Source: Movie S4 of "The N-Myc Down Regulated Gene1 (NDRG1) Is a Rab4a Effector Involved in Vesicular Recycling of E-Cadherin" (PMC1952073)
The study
The authors ask what NDRG1, a protein reported to suppress prostate and breast cancer metastasis, does in cells, and whether it has any connection with the adhesion molecule E-cadherin. They use live confocal microscopy, cell fractionation and binding assays in human cell lines.

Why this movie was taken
E-cadherin adhesion depends on extracellular calcium. HEK293 cells stably expressing NDRG1 fused to DsRed2 (red) were transiently transfected with E-cadherin fused to EGFP (green). About 24 h later, calcium was chelated with 2.5 mM EDTA (30 min in the methods), and the cells were plated in calcium-supplemented medium and imaged live. Single panel, both channels overlaid; pixels with both signals look yellow to orange. Spinning-disk confocal, 100× objective, stated rate 1 image per second; 59 frames in the file. No clock or scale bar is visible, and the time between replating and the first frame is not given.

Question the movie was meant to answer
Where are the NDRG1 and E-cadherin signals in a living cell after calcium is restored, how do they move, and what is their spatial relation over time?

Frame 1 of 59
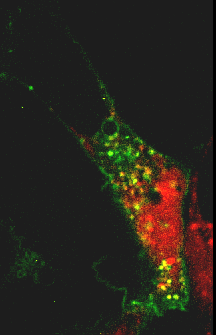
E-cadherin is a transmembrane adhesion protein whose extracellular domains need calcium to bind partners on neighbouring cells. In other epithelial cells, chelating calcium breaks these bonds and much E-cadherin is internalised; restoring calcium lets endosomes recycle it, alongside newly made protein, to rebuild contacts. NDRG1 has no transmembrane segment, so it could meet this cargo only by being recruited to the cytosolic face of vesicles. The movie asks whether the two share carriers and travel together.

The central HEK293 cell has already attached and extended thin processes. Its E-cadherin outlines the plasma membrane and processes but also fills many puncta, so a large intracellular pool exists, though endocytic and secretory vesicles cannot be told apart here. An E-cadherin-lined ring near the base of the processes is probably a large vacuole. NDRG1 fills much of the cell body diffusely, and many puncta toward the processes and at the opposite end carry both signals, others mainly one. The neighbour beside it has NDRG1 but little E-cadherin-EGFP, as expected from transient transfection, so their border need not be an E-cadherin junction.

Overlap in one frame shows proximity, not binding, and the brightest NDRG1 patches could include DsRed2 aggregates. Shared movement would be stronger evidence.

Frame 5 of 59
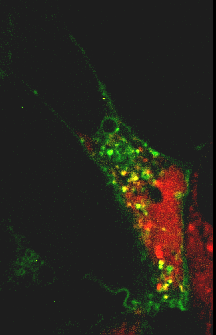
Carriers holding both proteins now show persistence, and one starts to travel. Several puncta keep NDRG1 and E-cadherin signal over about four seconds at the stated rate, including the tight pair toward the cell end opposite the processes and one midway along the flank. They mostly jiggle in place, as tethered or crowded endosomes would. Near the very tip of that end, a round dual-labelled punctum is missing from its place after three seconds, and an elongated carrier appears just inward of it. A second later a rod with both signals lies tilted against the neighbour-facing membrane. The two may be one endosome stretched by a motor, though a second carrier entering focus is possible. Reaching the membrane is not insertion, and shared residence is not binding.

The two proteins also behave separately. An NDRG1-rich body beside the pair slides along it, then stretches toward the cell centre while the pair holds position, so it is probably a distinct compartment or a DsRed2 aggregate. A larger E-cadherin-rich compartment comes into focus, or arrives, under the membrane facing the neighbour.

An E-cadherin bead on one process creeps toward the cell body, perhaps by retrograde transport or membrane flow, and a thin curled process at the opposite end swings outward.

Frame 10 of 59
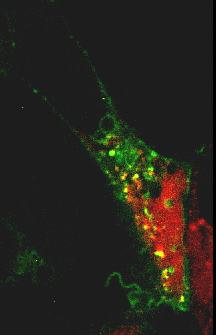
Dual-labelled carriers keep moving, and one runs along the cell surface. The rod beneath the neighbour-facing membrane slides toward the tip of the cell end opposite the processes, covering about one and a half times its own length in five seconds. It keeps NDRG1 and E-cadherin together throughout and ends at the corner. A cytoskeletal track beneath the membrane would explain so straight a path. This is the clearest joint movement near the surface so far, although I see no fusion. The tight pair farther in moves differently: it rotates and shifts toward the cell centre, mostly over the last two seconds, and ends pressed against the NDRG1-rich body, so they are probably tethered or share a track.

E-cadherin also occupies membranes without obvious NDRG1 enrichment. The compartment beneath the membrane facing the neighbour leaves it within a second, drifts inward and resolves into a ring around a dark lumen. A mainly E-cadherin punctum on the flank moves away from the processes, then elongates, perhaps as a tubulating endosome or two touching ones.

The process bead has largely stalled, while the thin process at the opposite end bends into an arch, showing a flexible, active periphery.

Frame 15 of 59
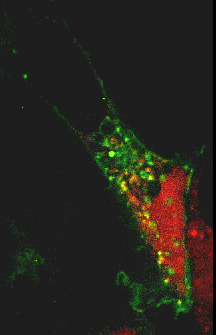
The dual-labelled rod that ran along the membrane settles at the corner of the cell end opposite the processes. It stretches briefly, then rounds up and holds there while its NDRG1 signal weakens more than its E-cadherin. A carrier docked near the surface would behave this way, but so would one leaving focus, and the adjoining membrane does not visibly brighten. The tight pair farther in also makes little net progress: its two compartments swing around each other from side by side to end to end, which suits endosomes tethered to each other or to the cytoskeleton. The NDRG1-rich body that pressed against them is no longer distinct one second into the interval, so it may have dispersed or left focus, and stable tethering looks less likely.

E-cadherin ring compartments persist within the NDRG1-filled cytoplasm without a strong NDRG1 coat. Another brightens beside the dark vacuole, and an E-cadherin spot appears at the upper corner of the membrane facing the neighbour. This could be a vesicle near the surface, but I see no fusion.

The process bead fades, and a brighter one appears farther out, either by outward movement or as a second bead entering focus. The arched process progressively shortens into a tight hook, probably retracting.

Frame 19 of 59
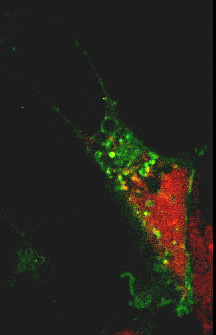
The cytoplasm at the cell end opposite the processes withdraws from its free side. NDRG1-filled cytoplasm there has narrowed to about a third of its width since 10 s, leaving a thin E-cadherin-lined sheet between the cell body and the hooked process. The end may be retracting or thinning, although a shift of the optical section could look the same. The dual-labelled carrier parked at the corner dims in both signals and is gone from that spot by the last frame, where an NDRG1-bearing streak lies just inward. Delivery, retrieval with the cytoplasm and loss of focus all remain possible.

Along the flank, a compartment carrying E-cadherin and some NDRG1 works toward the same end, stretches, regains a ring shape, then resolves into two touching puncta. A neighbouring dual-labelled punctum barely moves, so whole-cell drift is not the cause. Slow motor transport with tubulation or division would fit, but so would two overlapping endosomes separating.

The tight pair opens into a loose cluster of three puncta, then one disappears, probably by leaving focus or merging.

The hooked process unfolds and keeps a long limb, so bending rather than the retraction I suggested now fits better. The spot at the upper corner of the neighbour-facing membrane is lost without a clear fusion signature.

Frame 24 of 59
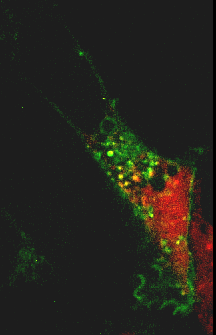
Carriers gather from several directions near the cell end opposite the processes, at the edge of the withdrawn cytoplasm. The flank compartment that last resolved into two puncta becomes compact again and keeps moving toward that end. The loosened cluster there shifts inward to meet it and looks mainly E-cadherin by the end. Nearby, another E-cadherin punctum moves through the NDRG1-rich cytoplasm mostly within two seconds, then stops beside a dual-labelled one. Start-and-stop movement followed by pairing suggests brief motor transport and tethering between endosomes. Since its NDRG1 enrichment is weak, strong NDRG1 labelling does not seem to be required for movement.

The upper stretch of the neighbour-facing membrane bows outward, and its E-cadherin line becomes brighter and more continuous. Local E-cadherin gathering would fit, but no carrier is seen inserting and the membrane lower down does not brighten, so a more upright or better-focused membrane is at least as likely.

A bead of E-cadherin on the other long process, not the one followed earlier, travels toward the cell body over the last three frames, slowing and rounding up, which fits retrograde transport or membrane flow. Near the upper corner of the neighbour-facing side, a second NDRG1-excluding vacuole becomes enclosed by cytoplasm, or comes into focus. The hooked process bends into an S as adjoining membrane rearranges into folds.

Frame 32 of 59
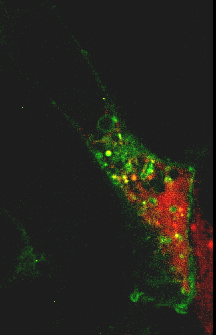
Carrier traffic now looks bidirectional, and carriers that met either come together or part. The two mainly E-cadherin compartments that gathered near the cell end opposite the processes become one bright body over two to three seconds, then spread into a looser shape. Fusion followed by tubulation would fit, but so would two endosomes pressing together. The E-cadherin punctum beside the dual-labelled one is gone by 26 s without making its partner brighter, so it probably left rather than fused.

The E-cadherin bead that had travelled toward the cell body pauses, moves back out along its process by 27 s, then fades, perhaps leaving focus. This weakens my suggestion of retrograde flow and better fits competing motors or fluctuating membrane. Meanwhile another E-cadherin punctum, with some NDRG1 signal in places, moves inward from the process base along the vacuole rim, while the bright dual-labelled punctum nearby hardly shifts.

Beside the large vacuole, a compact E-cadherin compartment opens into an elongated loop within about a second, still touching an NDRG1-rich punctum, as tubulation or overlapping vesicles could produce. A small E-cadherin ring gradually appears within the NDRG1-rich cytoplasm, probably coming into focus.

The S-shaped process curls into a tight loop. The upper neighbour-facing membrane holds its brighter E-cadherin line, without a visible delivery event.

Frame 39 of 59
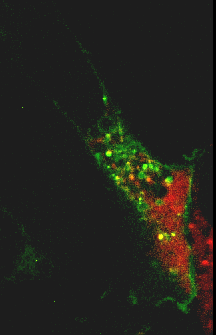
Carriers holding both proteins move together more convincingly here. A bright dual-labelled punctum near the end opposite the processes appears within about two seconds, then edges toward the process side and lines up with an E-cadherin compartment and another dual-labelled punctum. It keeps both signals throughout, as a shared endosome would, though it may first have risen into focus and the alignment shows no fusion. NDRG1-filled cytoplasm also widens again in that end around 34 to 36 s, which favours a flexing edge or focus change over steady retraction.

The E-cadherin ring in the NDRG1-rich cytoplasm moves away from the neighbour-facing membrane in steps: it creeps, pauses for about two seconds, blurs, then reappears farther in. The bright punctum near the process base stays put. Interrupted inward transport fits better than smooth cytoplasmic flow, and no strong NDRG1 coat accompanies it. The elongated loop beside the vacuole quickly resolves into compact puncta, so overlapping vesicles now seem as likely as tubulation followed by division.

An E-cadherin bead reappears on the long process and moves toward the cell body, fastest in the last second. The curled process loses definition as nearby membrane arches, and the upper neighbour-facing membrane stays bright without a visible insertion event.

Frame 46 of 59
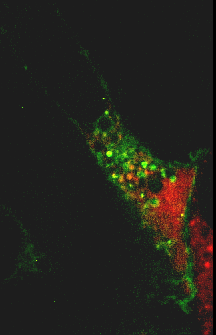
The cell end opposite the processes thins again in this optical section, and its dual-labelled cluster changes with it. NDRG1-filled cytoplasm narrows from the free side, leaving the cluster at an E-cadherin-lined margin. The cell may be withdrawing this edge, but the nearby arched membrane also fades, so tilt or a focus change is equally plausible. The cluster's brightest punctum drifts back away from the processes and dims in both signals nearly in step until the last second, when NDRG1 drops more sharply and it looks mainly E-cadherin. NDRG1 could have been released, but the surrounding NDRG1 vanishes too, so leaving focus is the simpler reading. Bleaching is unlikely, because the neighbour's NDRG1 does not fall.

The process bead enters the cell body mostly within the first second, then stops at the vacuole rim, which suits transport followed by tethering. The ring in the NDRG1-rich cytoplasm continues inward, then halts and edges back beside another E-cadherin compartment, which argues against steady flow. A small dual-labelled punctum already lying just inside the upper neighbour-facing membrane dims, then reappears close against it, brightens and stays there: a possible delivery carrier, but I see no fusion or clear E-cadherin gain.

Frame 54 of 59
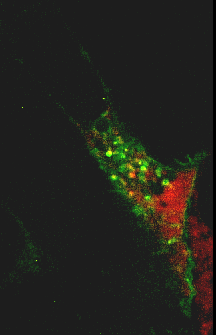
The possible delivery carrier beneath the neighbour-facing membrane does not deliver visibly: the dual-labelled punctum holds there for several seconds, slips inward with both signals at about 50 s, then blurs. Leaving with its cargo weakens delivery, and the membrane shows no clear E-cadherin gain.

Other carriers behave like endosomes pausing, meeting and reversing. An E-cadherin ring creeps from the upper edge of the NDRG1-rich region toward the dark vacuole, ending against a small NDRG1-bright spot. Beside the vacuole, two E-cadherin puncta touch and then resolve as one, with some NDRG1 signal; fusion and overlap both fit. The bright dual-labelled punctum nearer the processes stays put, arguing against whole-cell drift. The bead at the other vacuole's rim edges outward, brightens, then largely vanishes within a second, so any tether was temporary.

At the opposite end, the cluster and NDRG1 fade, then partly return, favouring a focus change or flexing edge over the steady retraction I considered. A small NDRG1-poor hole opens in the smooth NDRG1-rich region, probably a vacuole entering focus.

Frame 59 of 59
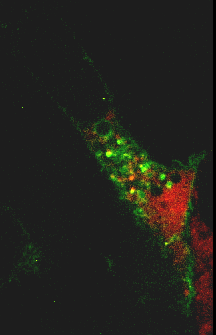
E-cadherin compartments continue to move and regroup inside the cell. Beside the dark vacuole, a second E-cadherin compartment becomes compact and moves toward the ring already there. Both then shift slightly deeper but remain distinct, so tethering fits and fusion is not shown. Another E-cadherin compartment, bordering the NDRG1-rich region, drifts over about three seconds toward a flank punctum and opens into a ring beside it. That punctum stays NDRG1-rich while its E-cadherin signal fluctuates, consistent with separate endosomes overlapping intermittently. The bright dual-labelled punctum nearer the processes again holds still and keeps both signals. A small dual-labelled punctum again lies beneath the neighbour-facing membrane, farther from the processes than before; it may be the carrier that slipped inward, and it does not insert visibly.

The small NDRG1-poor hole fades, so it probably left focus. A vacuole remains the best reading, because this NDRG1 fusion is largely excluded from nuclei in other recordings of the same study, which makes a nucleolus unlikely.

The neighbour-facing membrane ends with its upper E-cadherin line only partly brighter than early on and its lower stretch unchanged. Across the movie, NDRG1 shares persistent, sometimes moving compartments with some E-cadherin, consistent with a recycling role, but neither binding, fusion nor surface delivery is shown.

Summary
E-cadherin reaches adhesion sites through secretion and recycling. In calcium-depleted intestinal epithelium it leaves the contacts for cytosolic structures [PMC1444913]; endosomes can return such cargo when calcium is restored. NDRG1 has no transmembrane segment, so it would have to join this traffic by recruitment to vesicle membranes.

At the stated rate the movie covers about 58 s. At 0 s E-cadherin already marks the cell surface, processes and many internal compartments, while NDRG1 is diffuse and punctate, with many puncta carrying both. One dual-labelled punctum near the processes stays almost still throughout. Near the opposite end, a dual-labelled rod runs along the neighbour-facing membrane from about 4 to 9 s, parks at the corner and is lost from there by 18 s. NDRG1-filled cytoplasm at that end narrows to about a third of its width between 10 and 18 s, partly refills around 34–36 s and thins again after 38 s, by edge flexing or focus change. Flank compartments gather toward it at 14–23 s. A bead comes in along a second process at 21–24 s and moves back out by 27 s; a bead then reaches the vacuole rim by 40 s. The upper neighbour-facing membrane brightens around 22–27 s, only partly persists, and shows no insertion event.

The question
The movie answers this partly. NDRG1 occupies a broad diffuse pool and puncta; E-cadherin occupies the plasma membrane, processes and internal puncta or rings. Their overlap is substantial but incomplete. Frames 1–5 show persistent dual-labelled compartments, frames 5–10 a dual-labelled rod moving along the membrane, and frames 32–39 a punctum moving with both signals. Frames 10–15 and 32–39 show E-cadherin compartments without strong NDRG1 enrichment. Movement is mostly short, intermittent and reversible. A shared recycling endosome is plausible: no endosomal marker is present here, but in another movie of the study NDRG1 puncta overlap internalised transferrin. Binding, net direction of traffic and surface delivery remain unshown, and there is no calcium-depleted or NDRG1-deficient comparison.

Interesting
1. Large NDRG1-excluding vacuoles differ: one near the processes has an E-cadherin rim, whereas the dark ones bordering the NDRG1-rich region lack a continuous one. They could be macropinosomes or swollen endosomes of different ages. The difference is fairly clear, the identity is not. Test with fluid-phase dextran pulses and Rab5/LAMP1 markers.

2. The balance of NDRG1 and E-cadherin changes on some puncta: the parked rod loses NDRG1 faster than E-cadherin by frame 15, and a cluster punctum looks mainly E-cadherin at frame 46. NDRG1 may bind membranes transiently. Confidence is low because focus shifts could mimic this, and the neighbour's NDRG1 signal falls by about a third over the movie. Test with fast volumetric imaging, photobleaching of NDRG1, and a monomeric tag, since DsRed2 forms tetramers.

3. E-cadherin beads reverse along a process (frames 22–40), suggesting competing motors or membrane flow. Reversal is moderately certain, but whether it is one bead is less so. Test with photoactivatable E-cadherin, a tubulin marker and nocodazole, and surface labelling to distinguish internal vesicles from membrane swellings.

